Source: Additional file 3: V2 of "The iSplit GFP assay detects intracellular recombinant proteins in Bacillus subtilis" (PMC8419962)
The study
The authors work on a split GFP assay for following recombinant proteins made inside the bacterium Bacillus subtilis. A short GFP fragment is fused to a target enzyme and a detector protein supplies the rest of GFP. They use bulk cultures, flow cytometry and single-cell imaging.

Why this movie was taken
It is the control with complete sfGFP, for comparison with the split GFP strains and an empty-vector strain. Strain DB430 carries the empty vector pBSMul1 and pHT01-sfGFP, which encodes sfGFP under an IPTG-inducible promoter. One chamber (0.7 µm high, about 80 × 90 µm, made to keep cells in a monolayer) is perfused with enriched LB medium containing 1 mM IPTG and 1 µM propidium iodide at 30 °C. Single panel, three merged channels: phase contrast (gray), sfGFP (green), and propidium iodide, which selectively enters dead cells (red). 100× objective; one image every 10 min; printed clock 00:00 to 17:40 hh:mm. Scale bar 10 µm.

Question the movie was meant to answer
How do sfGFP-producing cells grow and look over time, how is the green signal distributed within and between cells, and does any cell death occur?

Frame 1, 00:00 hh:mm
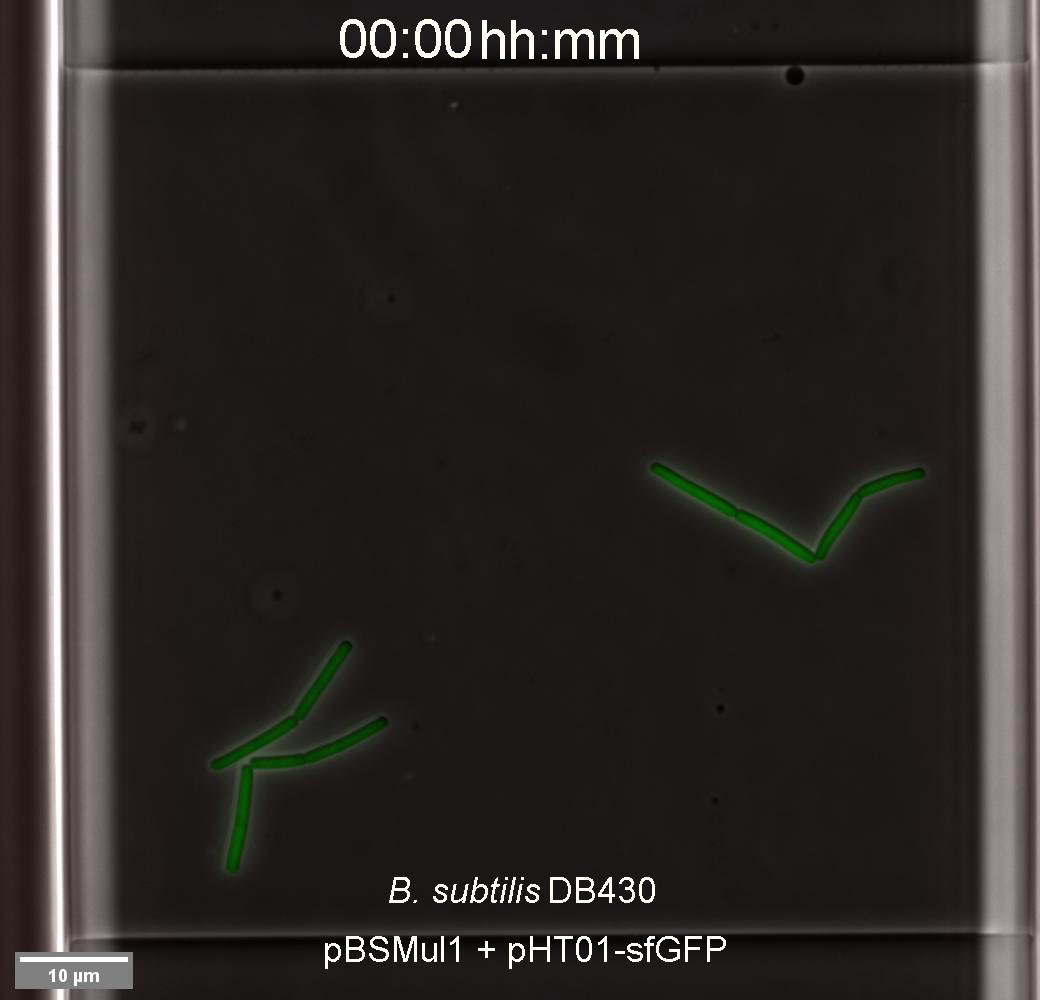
Each *B. subtilis* rod is a small protein factory. IPTG releases the LacI repressor from the promoter on pHT01, ribosomes translate the transcript, and sfGFP folds and matures in the cytoplasm, where it stays because it carries no export signal. sfGFP is stable, so its brightness reflects synthesis balanced mainly against dilution by growth. Rods normally elongate by inserting wall along their sides, divide at a mid-cell septum, and often stay linked until autolysins cut the shared wall. Propidium iodide reaches DNA only where the membrane has failed. The movie tests whether cells making a complete, soluble fluorescent protein under continuous feeding keep growing, stay alike and stay alive.

The founders are two small groups of linked or touching rods, with segments of roughly 5–8 µm; some may hide an unseen septum. The chains kink at the junctions, where sfGFP dips, as expected if septa already separate the cytoplasms while the walls still hold together. sfGFP is already present in every cell and fills each rod evenly, without polar foci that would suggest aggregates, but the level is not identical: in the upper group, one outer pair of rods is about 15–30% dimmer than the pair it is linked to. Expression therefore began before this frame, through earlier induction or promoter leak. No cell shows propidium iodide, so all membranes appear intact, and nearly the whole chamber is free for growth.

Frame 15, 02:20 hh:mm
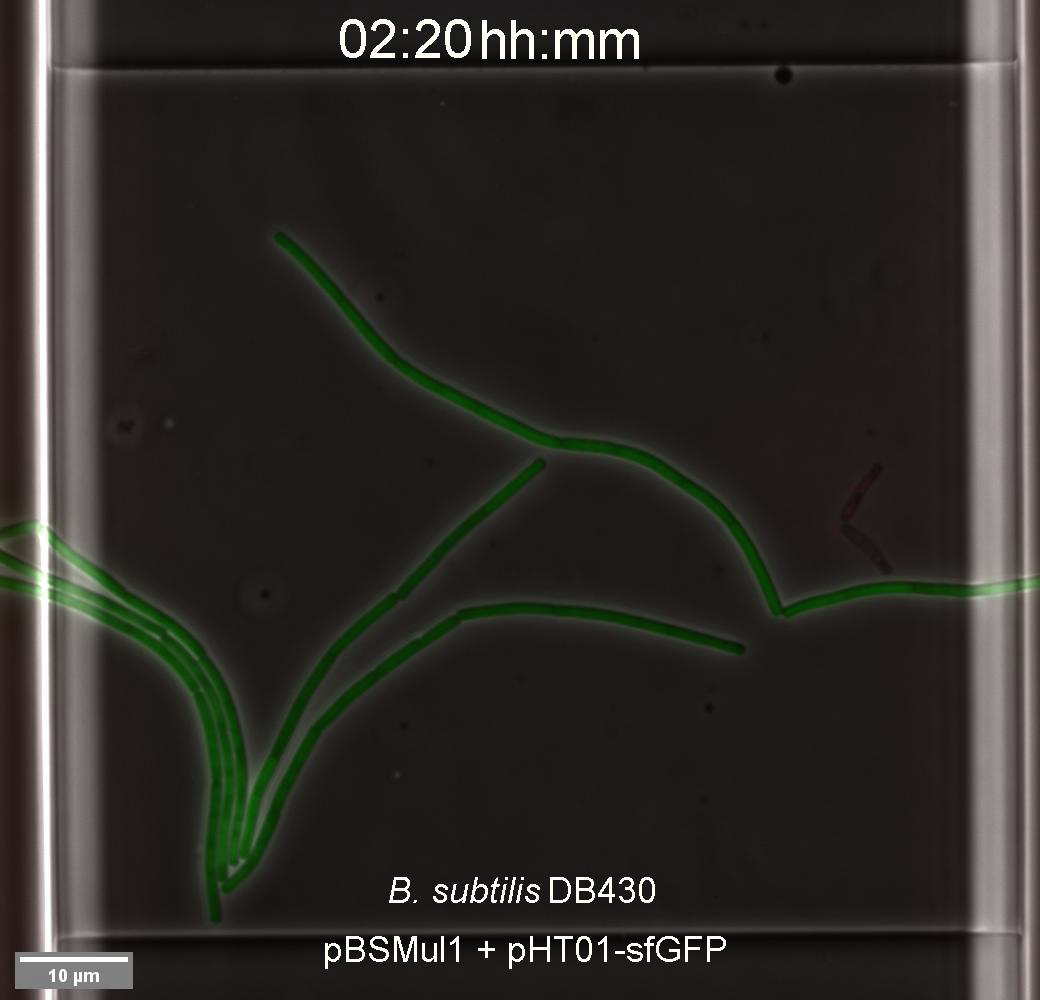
Most founders grow exponentially while making sfGFP, but two sister rods die. The upper living chain lengthens from about 17 to 44 µm in the first 70 min, a doubling time near 50 min. Its daughters mostly stay linked, probably because septal wall is cut more slowly than cells divide. Pushed by growth along their whole length, the chains bend or hinge at weak junctions, fold into parallel bundles, and extend past the chamber's sides. sfGFP remains even along them but falls by roughly a fifth over the interval, so synthesis lags slightly behind dilution.

The sister rods barely elongate from the start. By 00:50 one has lost sfGFP and taken up propidium iodide. Its partner still looks intact then, carries dye and sfGFP together at 01:00, and has lost its sfGFP by 01:10. Separate failure fits separate cytoplasms, and the mixed stage shows that the small dye enters before the larger protein has escaped. The dye later fades, possibly as DNA degrades or escapes. The sisters started about 15–30% dimmer than the linked survivors; low sfGFP and poor growth together fit cells already impaired, but two cells cannot establish that. The cause is unclear: prior damage, prophage or autolysis are possible, and expression burden alone would not explain the thriving neighbours.

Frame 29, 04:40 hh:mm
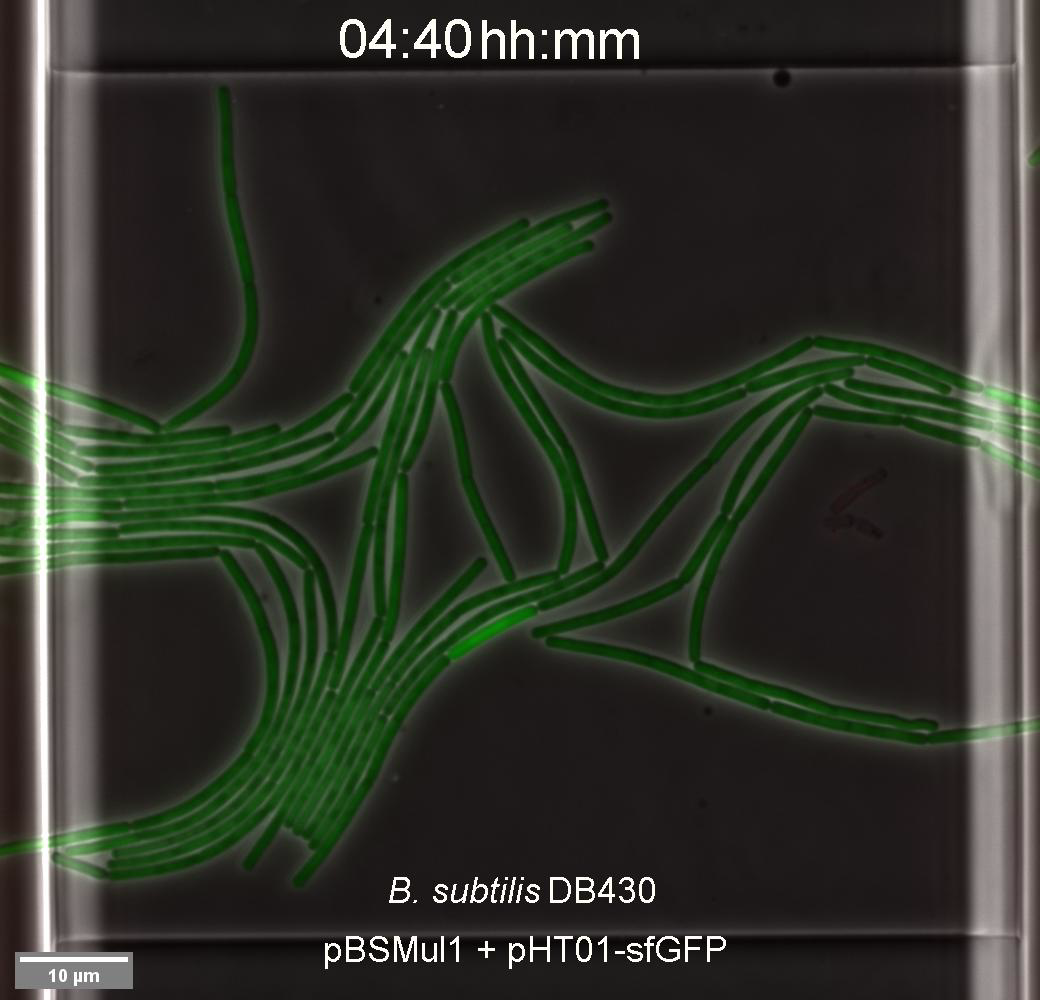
Growth and division continue, but sfGFP level is no longer uniform: one rod, nearly 9 µm long, has become clearly brighter than its chain-mates. At 04:00 it already has nearly twice the typical level, and by 04:40 it is about 1.4-fold brighter again, with sfGFP spread along its whole length and no propidium iodide. Its linked neighbours stay ordinary, which fits a septum sealing its cytoplasm. Over those 40 min it lengthens only from about 8.4 to 8.8 µm. At the early 50-min doubling time, an almost complete stop in dilution with synthesis still running would by itself produce a rise of this size, so growth arrest can account for most of the brightening. Faster synthesis, perhaps from higher plasmid copy number, may add to it but is not required.

Elsewhere, elongating chains buckle at their junctions into zigzags, which fold into side-by-side bundles. Free ends inside the chamber show that some links have been cut, while bundles push out past both sides, so visible biomass underestimates growth. No new death is visible; the two dead sisters remain as faint, increasingly ragged remnants.

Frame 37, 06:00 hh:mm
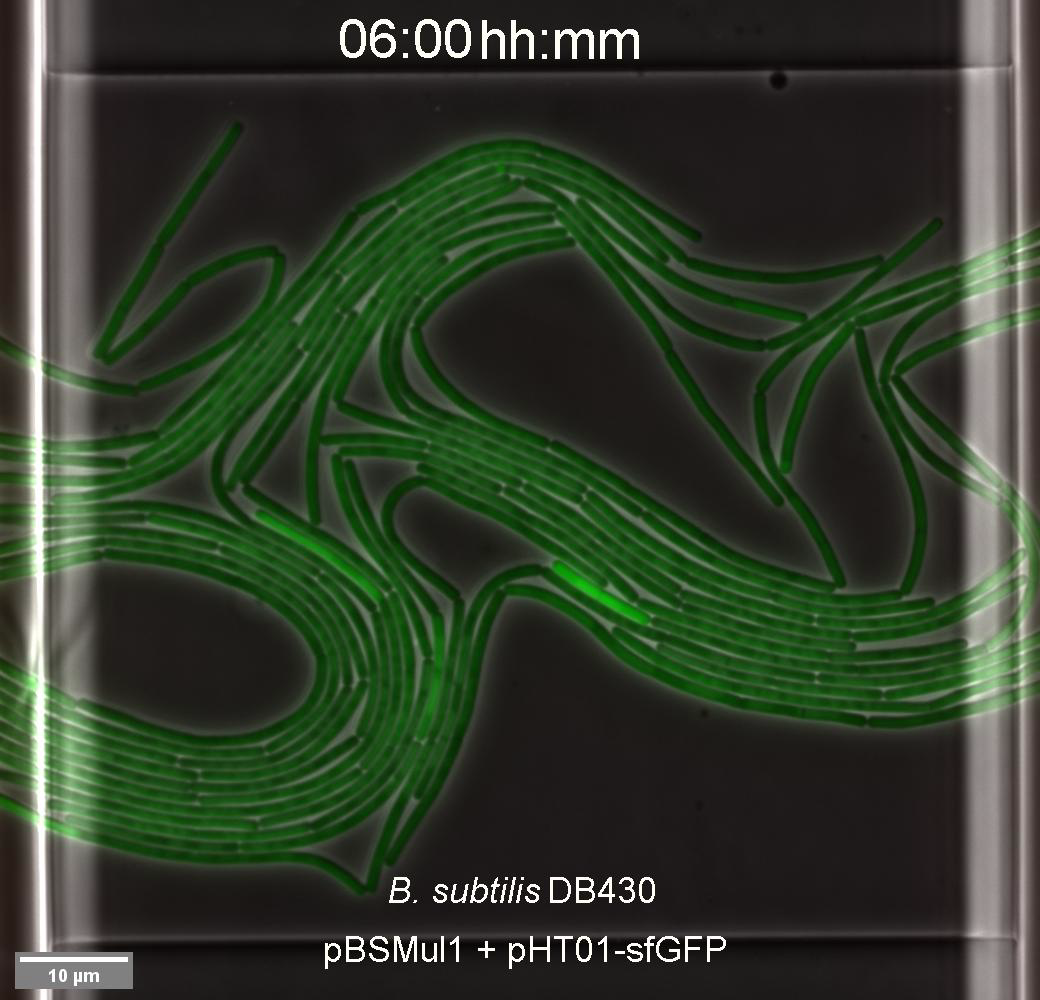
The first bright rod is still growing very slowly and still accumulating sfGFP. It lengthens only from about 9 to 10 µm in 80 min, when the early 50-min doubling time would triple its length or add daughters, while its sfGFP rises by more than a third and levels off only toward 06:00. It excludes propidium iodide, so it is nearly arrested but not leaky: synthesis continues in a cytoplasm that hardly expands, and the protein piles up.

A second bright rod or linked pair emerges in another bundle from about 05:20, and a third stretch brightens moderately. The second is not arrested: it lengthens from about 12 to 14 µm between 05:30 and 06:00 while brightening, more slowly than ordinary cells, so lost dilution is not the only route to high sfGFP. These switches are scattered and asynchronous, pointing to differences within cells, such as stress or plasmid dose, more than a shared medium change.

Most cells remain evenly dim and growing. Their chains hinge, fold and zip into broad curved bundles. Elongating chain ends run into the two dead sisters from about 05:00, break and shove them toward the side by 05:30, and they are gone from view by 06:00. No new death appears.

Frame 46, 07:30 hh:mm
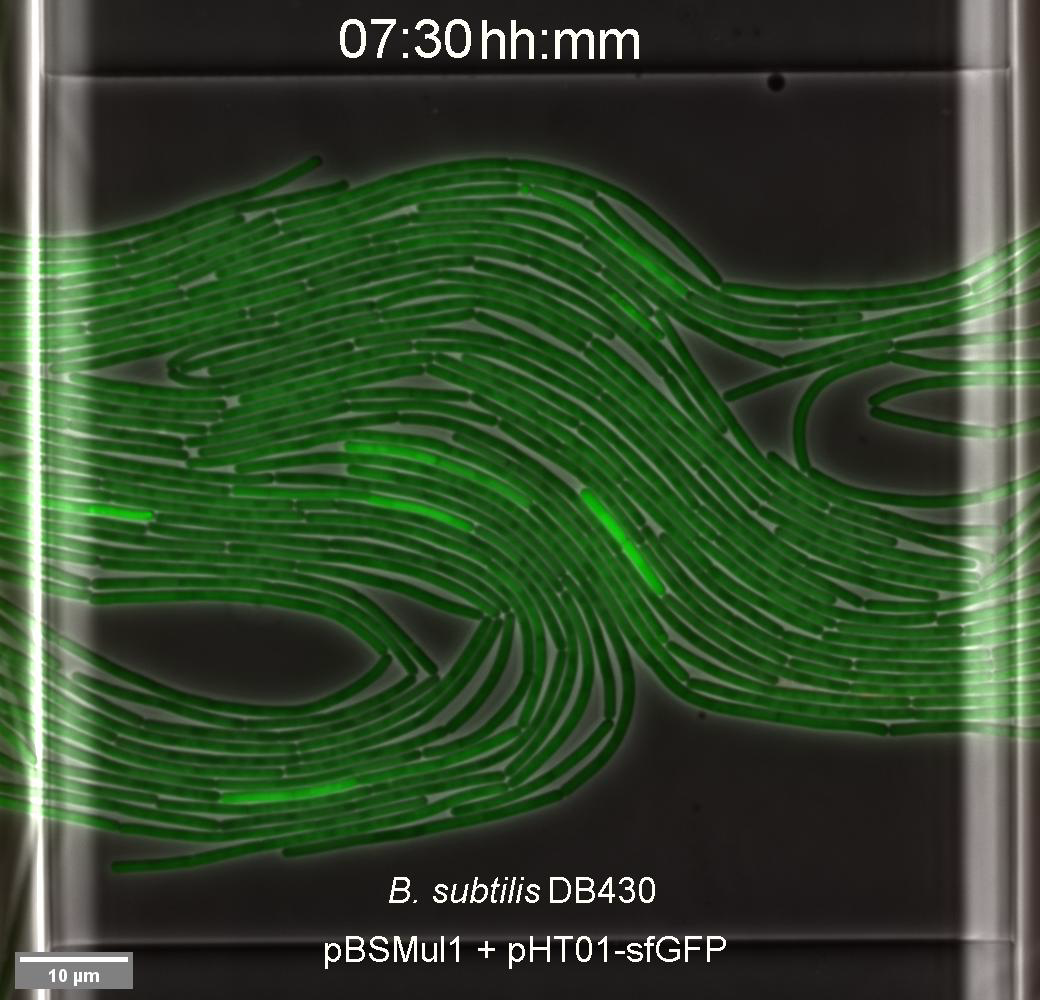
Continuing growth packs the chains into a nearly continuous aligned sheet: bundles lengthen between neighbours, close the gaps and slide out through the sides, so much new biomass leaves the view.

High-sfGFP stretches become more numerous, with new ones near the lower and upper edges of the sheet from about 07:00. They keep the two growth states apart. The first bright rod creeps from about 10 to 12 µm in 90 min and its sfGFP is now nearly level, while the second stretch grew from about 14 to 17 µm by 06:40, and on to nearly 19 µm by 07:00, before sliding largely out of view. The moderately bright stretch seems to extend into two adjacent segments. Growing lineages probably pass on a raised sfGFP pool or its cause, such as higher plasmid dose, while slow growth concentrates sfGFP most strongly.

Death returns with a new form. Between 07:10 and 07:20 a stretch of chain at least 20 µm long, probably several linked cells, loses its sfGFP and collapses into a granular, faintly dye-stained remnant, and growing neighbours have closed over most of it by 07:30. So much cytoplasm lost within one 10-min interval fits lysis rather than slow leakage. No bright rod takes up propidium iodide.

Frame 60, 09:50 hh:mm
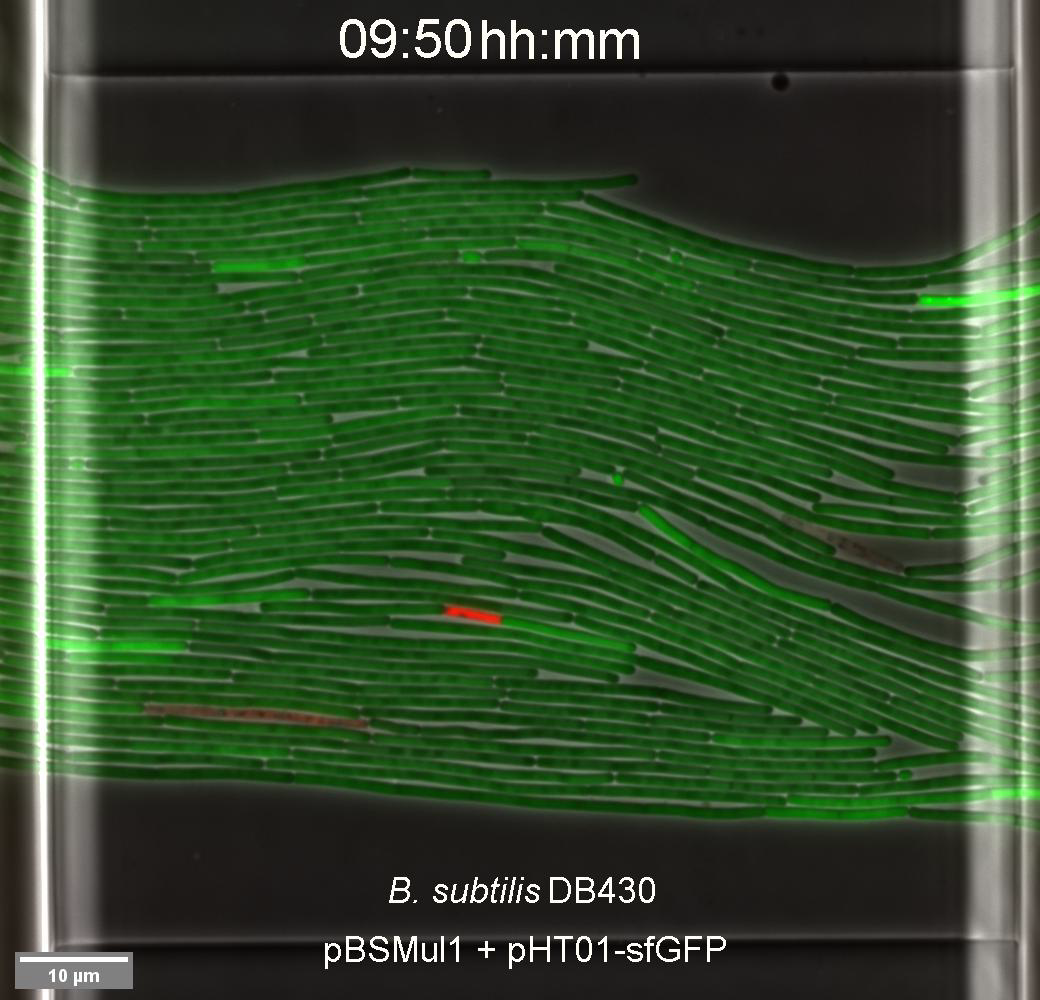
The population keeps growing while deaths become more frequent, and the oldest high-sfGFP rod lyses. It creeps to nearly 14 µm and stays bright through 09:30, with a mid-length dip suggesting a septum. At 09:40 a granular remnant of the same length, with faint propidium iodide and almost no sfGFP, lies in its place in the chain, so both halves failed within 10 min; by 10 min later the remnant is shrinking. High sfGFP thus did not mean lasting viability, though whether burden or an earlier defect killed it is unknown.

Other cells die too. About 16 µm of an ordinary chain at the lower edge bursts to a faint remnant between 08:00 and 08:10. At 08:30 a short, moderately bright cell takes up dye while keeping its sfGFP, then is carried out. One short chain member shows weak dye at 08:40 and stains strongly by 09:00, while its brighter neighbour stays intact. A remnant about 20 µm long appears between 09:40 and 09:50. Strong staining fits a leaky cell retaining its DNA; the faint remnants fit lysis that disperses or degrades it.

Survivors fill the folds and align into a straight sheet, its growth vented through the sides. Small round sfGFP bodies at some cell ends are probably minicells from misplaced division, though rounded fragments are possible.

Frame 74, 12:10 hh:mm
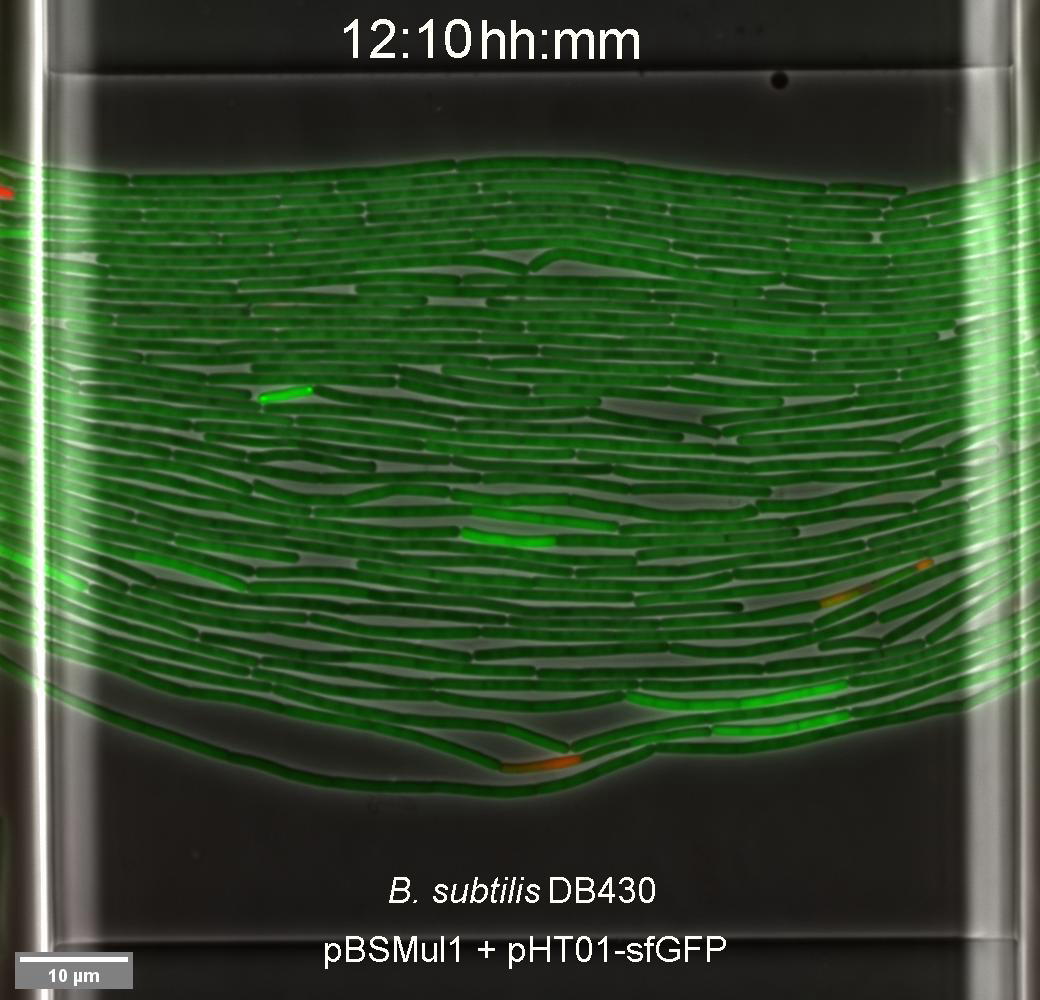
The population keeps growing and exporting cells through the sides, while single cells keep dying. Several rods become dye-positive at 11:00, and by 12:10 three more stained segments have appeared, the smallest already at 12:00. Dying cells pass through a stage with both sfGFP and propidium iodide: one near the upper edge loses its sfGFP signal over about 30 min as its dye strengthens, while one near the lower edge keeps most of it until it leaves. Two long stretches, at 11:00 and 11:40, instead turn directly into faintly stained remnants, the first fading to a streak, which fits lysis.

A rod of about 4 µm, noticeable at 10:40, gains only about 1 µm by 12:10 but becomes about 1.7-fold brighter. Concentration during near-arrest fits. Small round sfGFP bodies do not visibly enlarge, supporting minicells.

Between 11:50 and 12:00 the whole sheet rearranges: rows separate, the lower chains bow outward, and the area covered by cells drops from about 77% to 66% despite growth. Buckling alone would bend chains but not remove them, so a group of chains has left the chamber, probably pushed or dragged out together by growth pressure or flow at the outlets.

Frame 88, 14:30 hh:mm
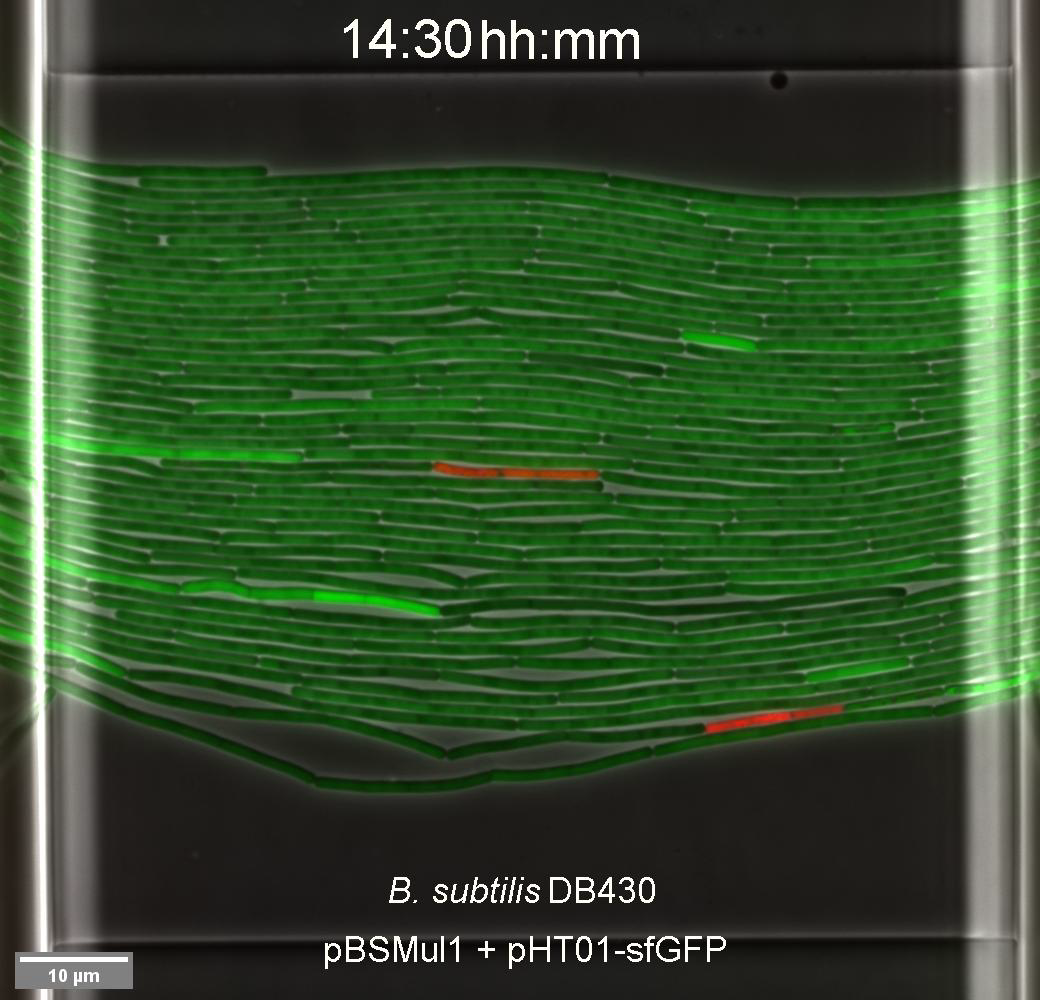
The sheet keeps growing and closes most of its gaps, while deaths in linked cells come in quick succession. At the lower edge, the dying rod has lost most of its sfGFP signal by 12:20–12:30 as the adjoining segment begins taking up propidium iodide. The stained pair then stays about 13 µm long, still intact in outline and strongly stained at 14:30, so it is leaky but not lysed. A second lower-edge rod, about 8 µm long, starts staining at 13:10 and is carried out after 14:00. A mid-sheet pair fails in steps: one segment stains at 13:10, the other weakly at 13:20 and more fully by 13:50. Such clustering suggests a shared inherited defect or local damage; in other *B. subtilis* cultures, endolysin released by dying cells weakens neighbouring walls (PMC5589764). A ragged, faint remnant at 13:00 instead fits lysis.

High sfGFP again has two growth states. One bright stretch lengthens from about 10 to 22 µm between 12:30 and 13:40, a doubling time near 65 min, and dims toward the end as its sfGFP is spread through new volume. A short upper rod stays near 6–7 µm from 13:20 while brightening, consistent with lost dilution. In another stretch, the terminal segment outshines its chain-mates by 14:10, showing that related cells diverge. Most cells stay moderately and evenly sfGFP-positive.

